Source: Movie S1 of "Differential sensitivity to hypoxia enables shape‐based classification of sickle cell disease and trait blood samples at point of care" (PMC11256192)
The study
The authors mix human blood samples (healthy, sickle cell trait or sickle cell disease) with a low or a high concentration of sodium metabisulphite, a chemical that removes oxygen, and image the red blood cells in a thin sealed glass chamber with a portable smartphone microscope.

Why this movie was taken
It records one disease (homozygous) sample, D188, in the low concentration, 0.1%; companion movies show the higher concentration and a trait sample. Blood is diluted about 20 times in RPMI-1640 medium, in a chamber about 30 µm high, at room temperature. Brightfield, unstained, no fluorescent marker; 40X objective. One panel: the bright area is the field of view, black outside. The movie covers 30 min, sped up 29.5 times; a label and a clock in minutes are printed in at least the last frame. No scale bar is seen in the frames supplied.

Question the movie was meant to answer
Does the appearance of the red blood cells change over 30 min in this solution, and if so when, in how many cells and in what way?

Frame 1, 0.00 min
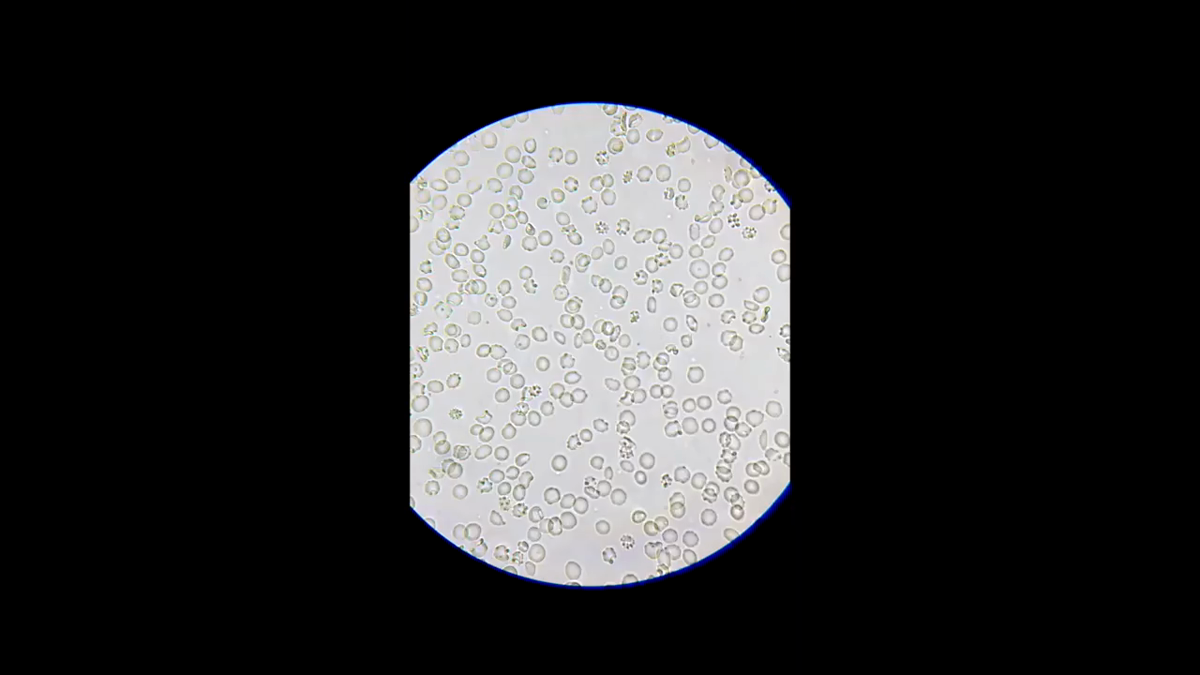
These are red blood cells from a person homozygous for sickle haemoglobin (HbS), lying in a thin sealed chamber. Each mature red cell is a bag of concentrated haemoglobin with no nucleus, and a flexible spectrin-based skeleton under its membrane lets it deform through capillaries. Oxygenated HbS stays dissolved. When it loses oxygen, a valine on its β-chain docks into a neighbouring molecule and the protein polymerises into stiff fibres that can push the cell into sickle, holly-leaf or angular shapes. Metabisulphite removes oxygen, and the sealed glass limits its return, so the experiment asks whether and when 0.1% is enough to drive that change.

At the start, most cells are still smooth and round or slightly oval, so widespread sickling is not evident. The population is already mixed, however. A few narrow, pointed cells may be irreversibly sickled cells, whose membranes keep that shape even with oxygen, though some could be discs seen on edge. Scattered cells carry regular knobs, and the most heavily studded look like echinocytes; medium, glass contact or dehydration probably causes this, rather than HbS fibres. Notched cells are harder to assign. Polymer itself is invisible here, so only later shape change in initially smooth cells can suggest new sickling.

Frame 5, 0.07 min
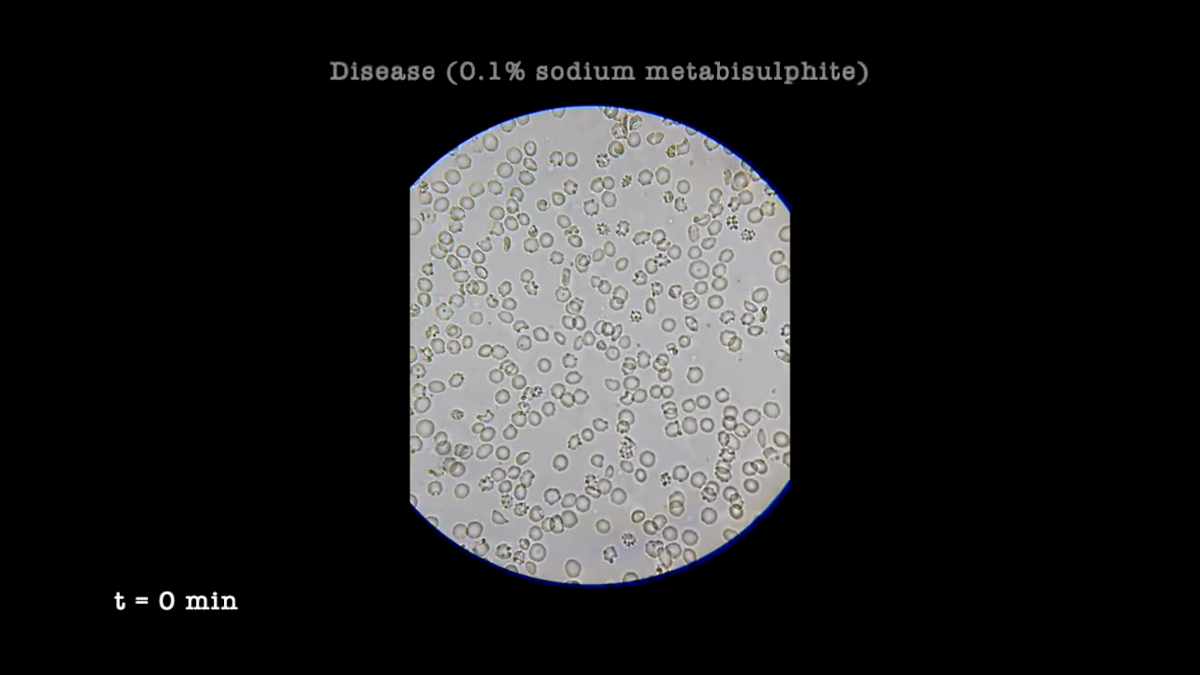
The red cells have not visibly begun a new round of sickling; the printed clock still reads 0 min. The smooth discs and ovals keep their outlines, and the narrow, notched and knobbed cells can be matched to themselves with the same basic shapes. A few cells shift or tilt slightly, as loosely settled cells do. Their darker, crisper rims accompany a dimmer background, so I read that as exposure or focus rather than a change in haemoglobin.

Probably the metabisulphite has not yet lowered oxygen enough. From other work, deoxygenated HbS polymerises only after a delay that depends very steeply on its concentration, so the densest cells would be expected to respond first. Early fibres too sparse to bend a membrane would not show here. The persistent knobs fit with echinocytes already present at the start, though this short interval cannot identify their cause.

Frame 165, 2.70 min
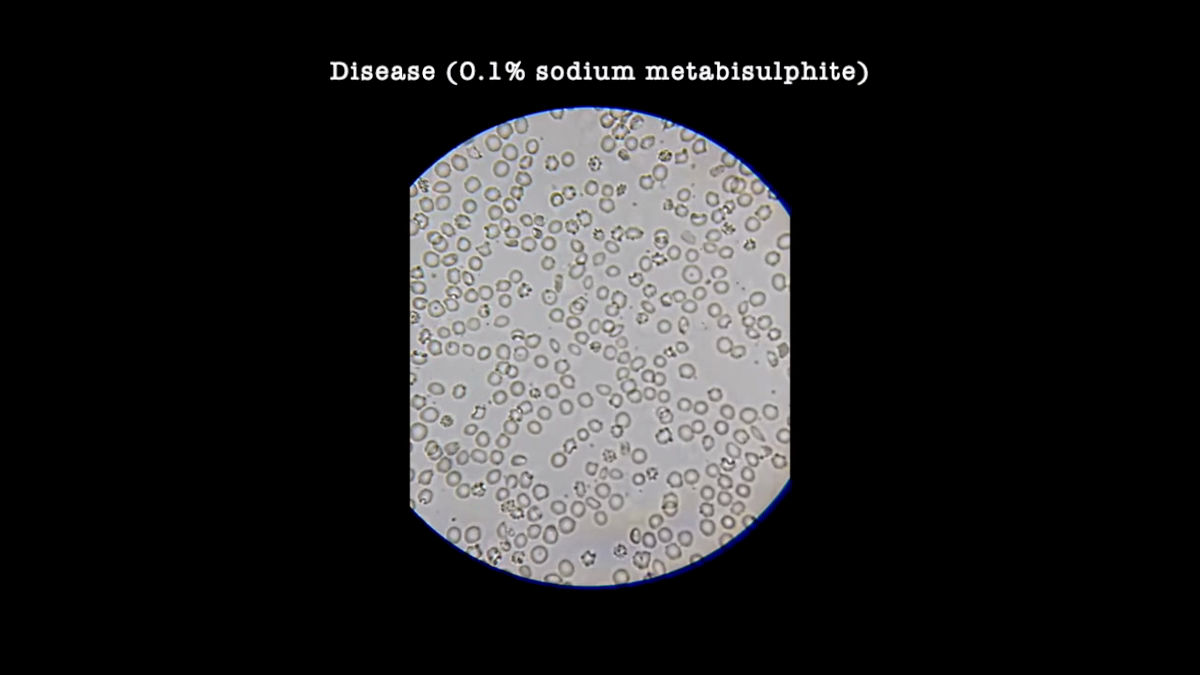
The red cells are settling and spreading out, but they still show no clear wave of sickling nearly three minutes in. Several overlapping pairs and small groups have slid apart, so more cells now lie singly. This gradual movement probably reflects sedimentation and weak flow in the chamber, with little lasting adhesion between those cells. Most discs and ovals keep smooth, rounded outlines, and the well-studded cells stay studded without an obvious increase in their number.

One notched cell changes from a crescent-like to a more four-cornered outline. Turning could expose a different side of an already misshapen cell, so I would not count it as new sickling. The discs' centres also grow steadily paler, but fine detail softens across the whole field at the same pace. Slow loss of focus explains that better than a change in cell thickness or haemoglobin.

Either oxygen is still too high for extensive HbS polymerisation, or the fibres are too few to deform the membrane; these frames cannot separate the two.

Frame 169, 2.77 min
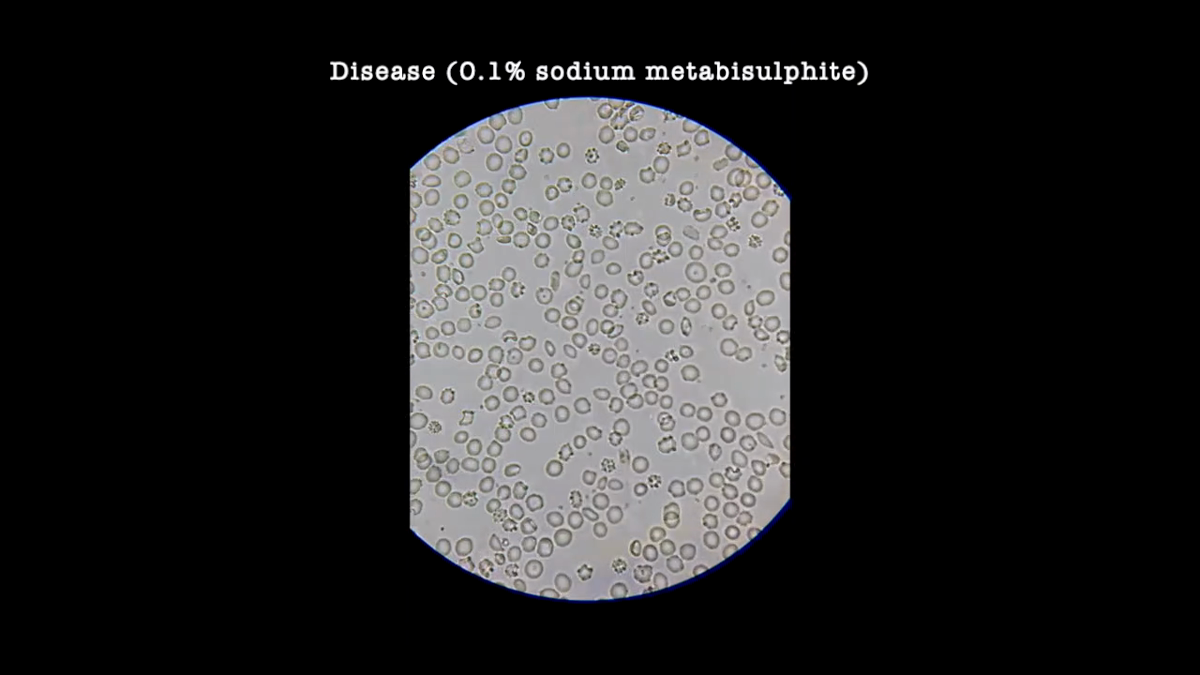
The red cells have not changed shape in these few seconds. The same discs, ovals, pointed cells and knobbed cells keep their neighbours, and overlapping pairs stay overlapped. The whole field, including the edge of the view, enlarges by about 5% and every rim becomes finer together, which fits refocusing rather than cells swelling or moving apart.

The sharper view shows the membranes better. Heavily studded cells resolve into separate, fairly evenly spaced knobs, and some cells that passed for round carry small bumps or shallow corners. Bumps spread around a rim fit early echinocytes, in which the membrane and its skeleton buckle outward; HbS fibres would more often draw a cell into a few long points or straight edges. Since these details appear with focus, they are not evidence of new polymerisation.

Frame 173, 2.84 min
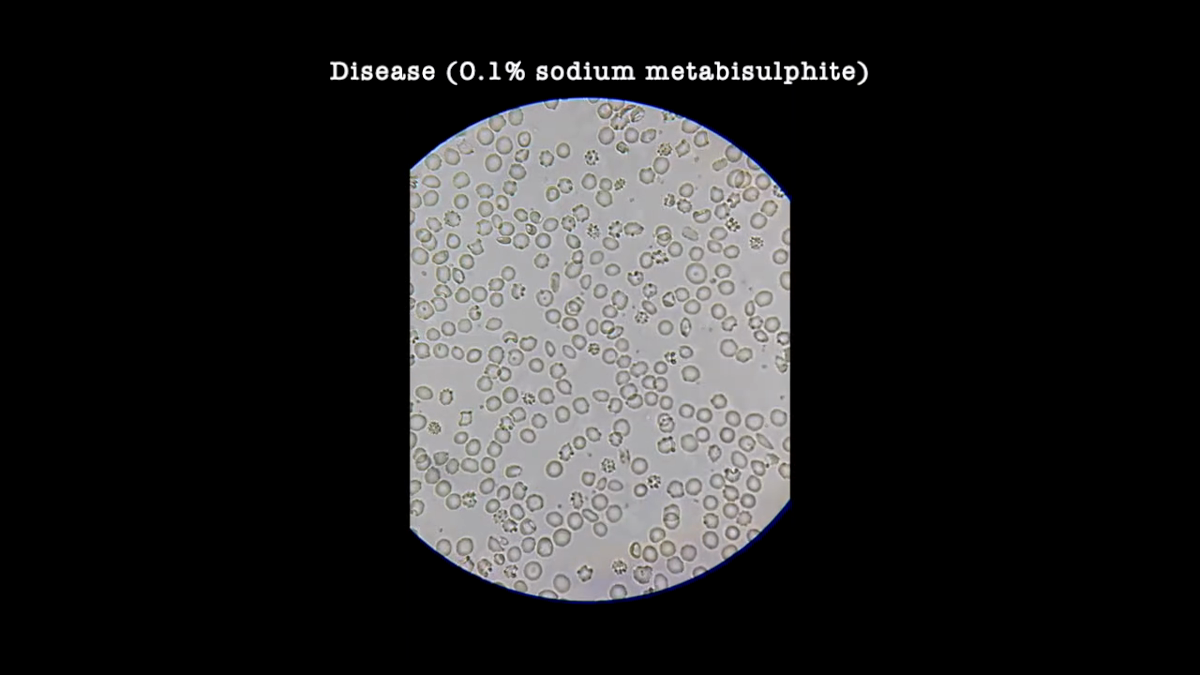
The red cells have not visibly started sickling in these four seconds or so. Discs that were smooth stay smooth, and the pointed, notched and studded cells keep both their shapes and their neighbours. Individual cells shift or rock slightly by differing amounts, as expected if many rest loosely on the glass. The number of heavily studded cells does not clearly rise, and their rims and knobs look crisper along with those of other cells, so focus is the simpler reading.

One small ring-shaped body beside a pointed cell now looks open and curved, and seems to lie closer to that cell. It is probably a cell fragment or vesicle turning over; a single tumbling particle says nothing about HbS polymerisation.

The lack of new angular cells means only that no polymer-driven distortion is visible yet. It does not show how much oxygen remains.

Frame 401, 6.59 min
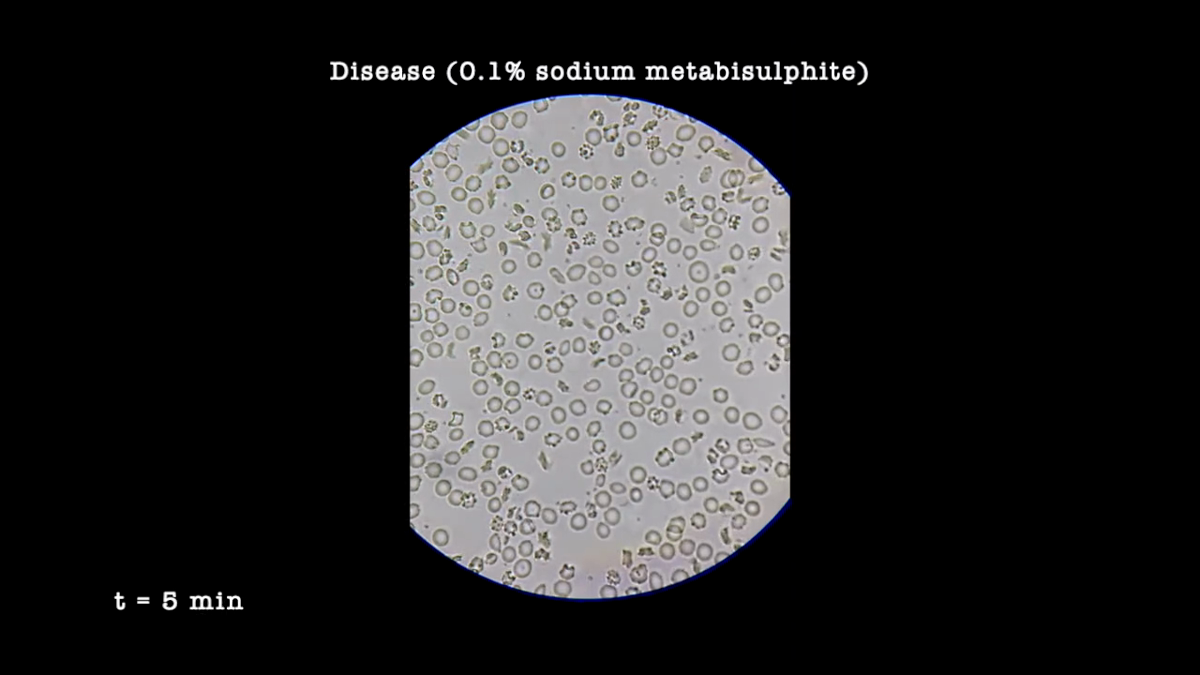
The red cells have begun to sickle. The first few smooth ovals turn mottled, dark and jagged at about 3.5 min, and more follow until several dozen across the field are distorted, though smooth discs still predominate. Each conversion is abrupt, often taking only seconds, and most converted cells stay that way. Unchanged discs beside them argue against focus. Some narrow profiles could be cells tipped on edge, but the ragged ends and growing numbers favour new distortion. In other work, sickle red cells grown in culture and given metabisulphite also waited about 4 min and then each changed within seconds (PMC3832362).

Probably oxygen has fallen far enough for HbS to form fibres that stiffen and bend the membrane, with haemoglobin packed into a narrower, thicker outline looking darker. Many early responders are small ovals, whereas the largest discs stay round. That fits denser cells polymerising first, as expected from the steep dependence of delay on concentration, with fetal haemoglobin perhaps protecting others; neither is measured here. Many studded cells keep their knobs, so the earlier echinocyte reading still holds.

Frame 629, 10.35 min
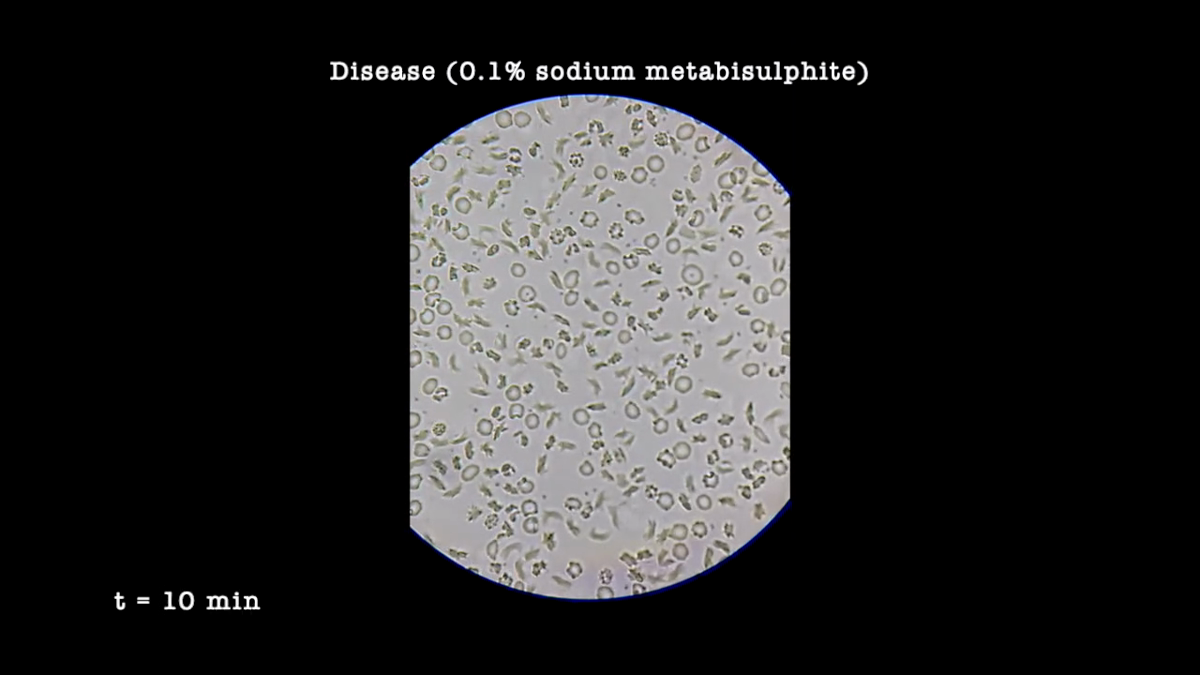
The red cells are now sickling en masse. Discs that had stayed smooth collapse into narrow crescents, pointed blades or ragged forms, mostly between about 7 and 9.5 min, and by 10 min distorted cells outnumber smooth ones. Conversions then seem to slow, and I see no clear reversals. Some narrowing may come from cells tipping on edge, but curved, tapered ends that persist favour real distortion.

Cells convert one by one throughout the field, and round discs survive right beside crescents. Neighbours presumably share similar oxygen, so the timing probably depends on each cell's own haemoglobin. The survivors range from small to very large discs, and many large discs have now collapsed too, so size alone does not predict resistance. Dilute HbS or abundant fetal haemoglobin could protect a cell of any size; transfused donor cells are another possibility. Many later converts are long, smoothly curved crescents. In other work, gradual oxygen loss favours elongated and crescent shapes, and rapid loss favours less distorted, granular ones (PMC5367819). The usual explanation is that slow deoxygenation starts few fibre domains, which grow long and aligned. Several studded cells still keep their knobs.

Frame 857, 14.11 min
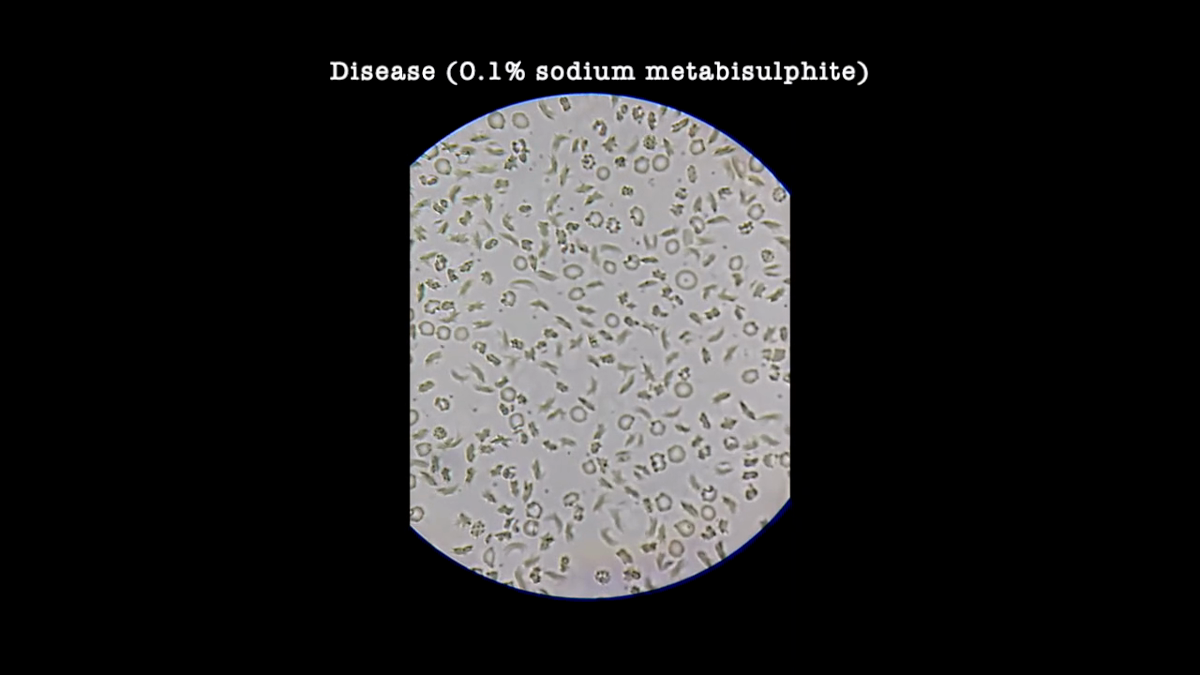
The sickling wave is now in its tail: more smooth cells collapse one at a time, but far fewer than between 7 and 9.5 min. One of two neighbouring discs narrows between about 12.2 and 12.9 min while its partner stays round. A mid-sized disc with a central spot flattens to an oval by about 12 min and draws out into a long crescent by about 12.5 min. Distorted cells keep their basic shapes and I see no reversals, so oxygen has probably stayed low enough to preserve the HbS polymer.

The slowdown probably reflects a shrinking pool of susceptible cells, leaving those with longer delay times or little polymerisable HbS; oxygen levelling off could also contribute. Several large discs remain round, including the largest, which also has a central spot, so the spot itself is not a mark of resistance. At least one other large disc develops a corner without collapsing, perhaps because fibres are pushing locally on its membrane, though tilt is possible. A round outline therefore need not mean a polymer-free cell. Many studded cells still keep their knobs.

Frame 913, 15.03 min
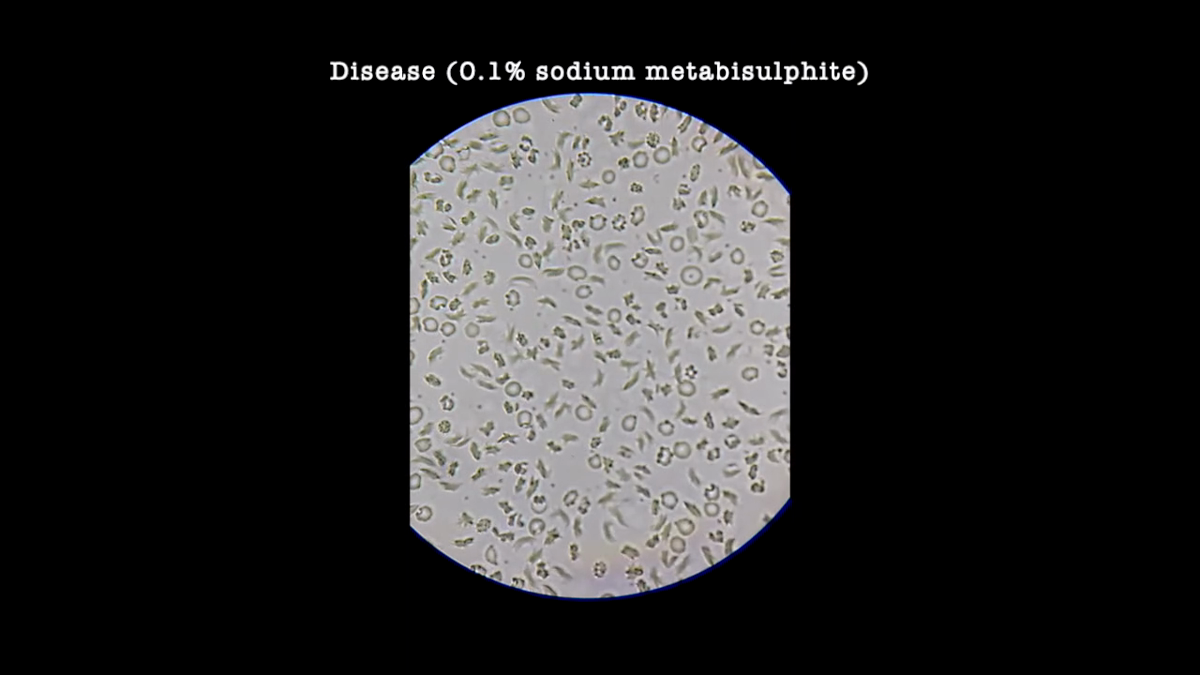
The sickled population holds steady over this minute: I can't identify a smooth disc that clearly collapses, or a crescent that clearly rounds up again. Shapes set during the main wave persist, as expected if HbS fibres still stiffen those cells and oxygen stays low. The remaining large discs, including the one with the central spot, keep their round outlines, and several cornered discs stay cornered without narrowing. This strengthens the idea that the easily sickled cells are largely spent, though one minute is too short to rule out slow converters.

The cells still move independently. One disc drifts away from its two neighbours, and a small knobbed cell beside a large disc turns until its projections look like a star. Its neighbours change little, so rotation is more likely than new polymerisation. Such movement suggests that at least some cells rest loosely rather than sticking to the glass, and that a single profile can mislead about a cell's true shape.

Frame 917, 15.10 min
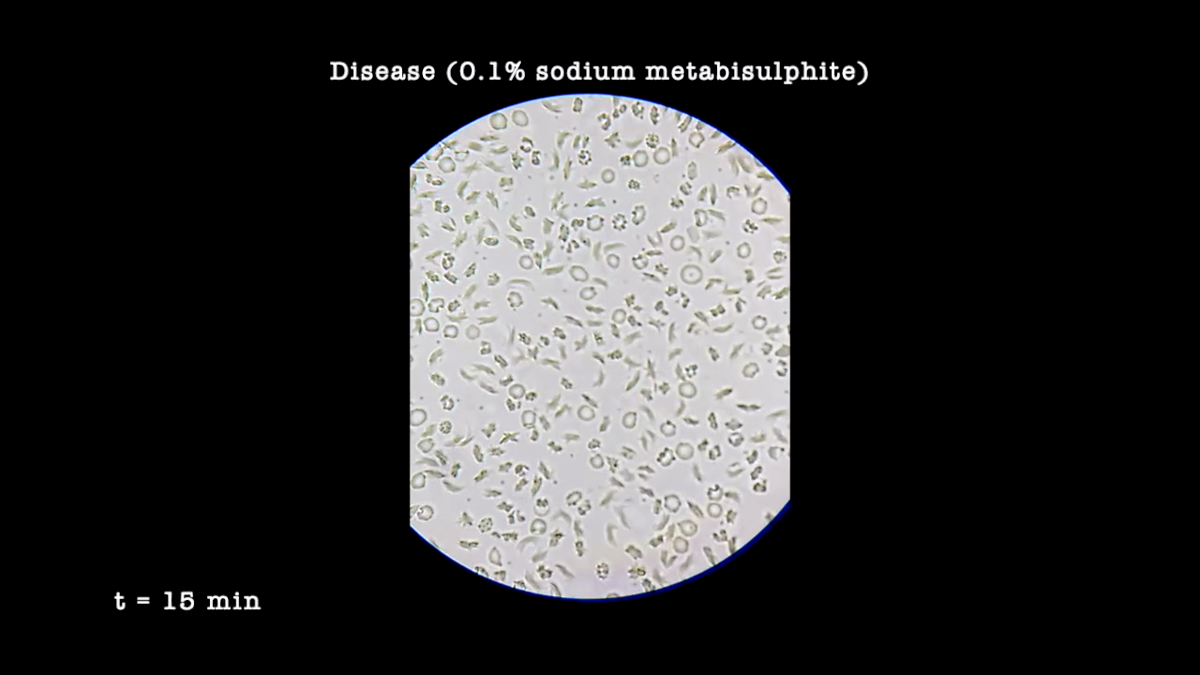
The red cells neither sickle nor recover visibly in these four seconds or so. Crescents, pointed blades and ragged forms keep their outlines, and the large round discs beside them, including the one with the central spot, stay round. Halfway through the recording, distorted cells still clearly outnumber smooth ones. This is what persistent HbS fibres in low oxygen would produce, though so short an interval cannot test whether the polymer is stable. The sickled cells look paler, but the background brightens with them, so this is exposure and not haemoglobin loss.

The small knobbed cell beside a crescent and a large disc loses its star-like profile and becomes a compact, lumpy one, while those two neighbours keep their shapes. That quick change supports the earlier reading that it was turning over. Other cells shift by slightly different amounts, so many are probably still loose, and distortion has not fixed them to the glass.

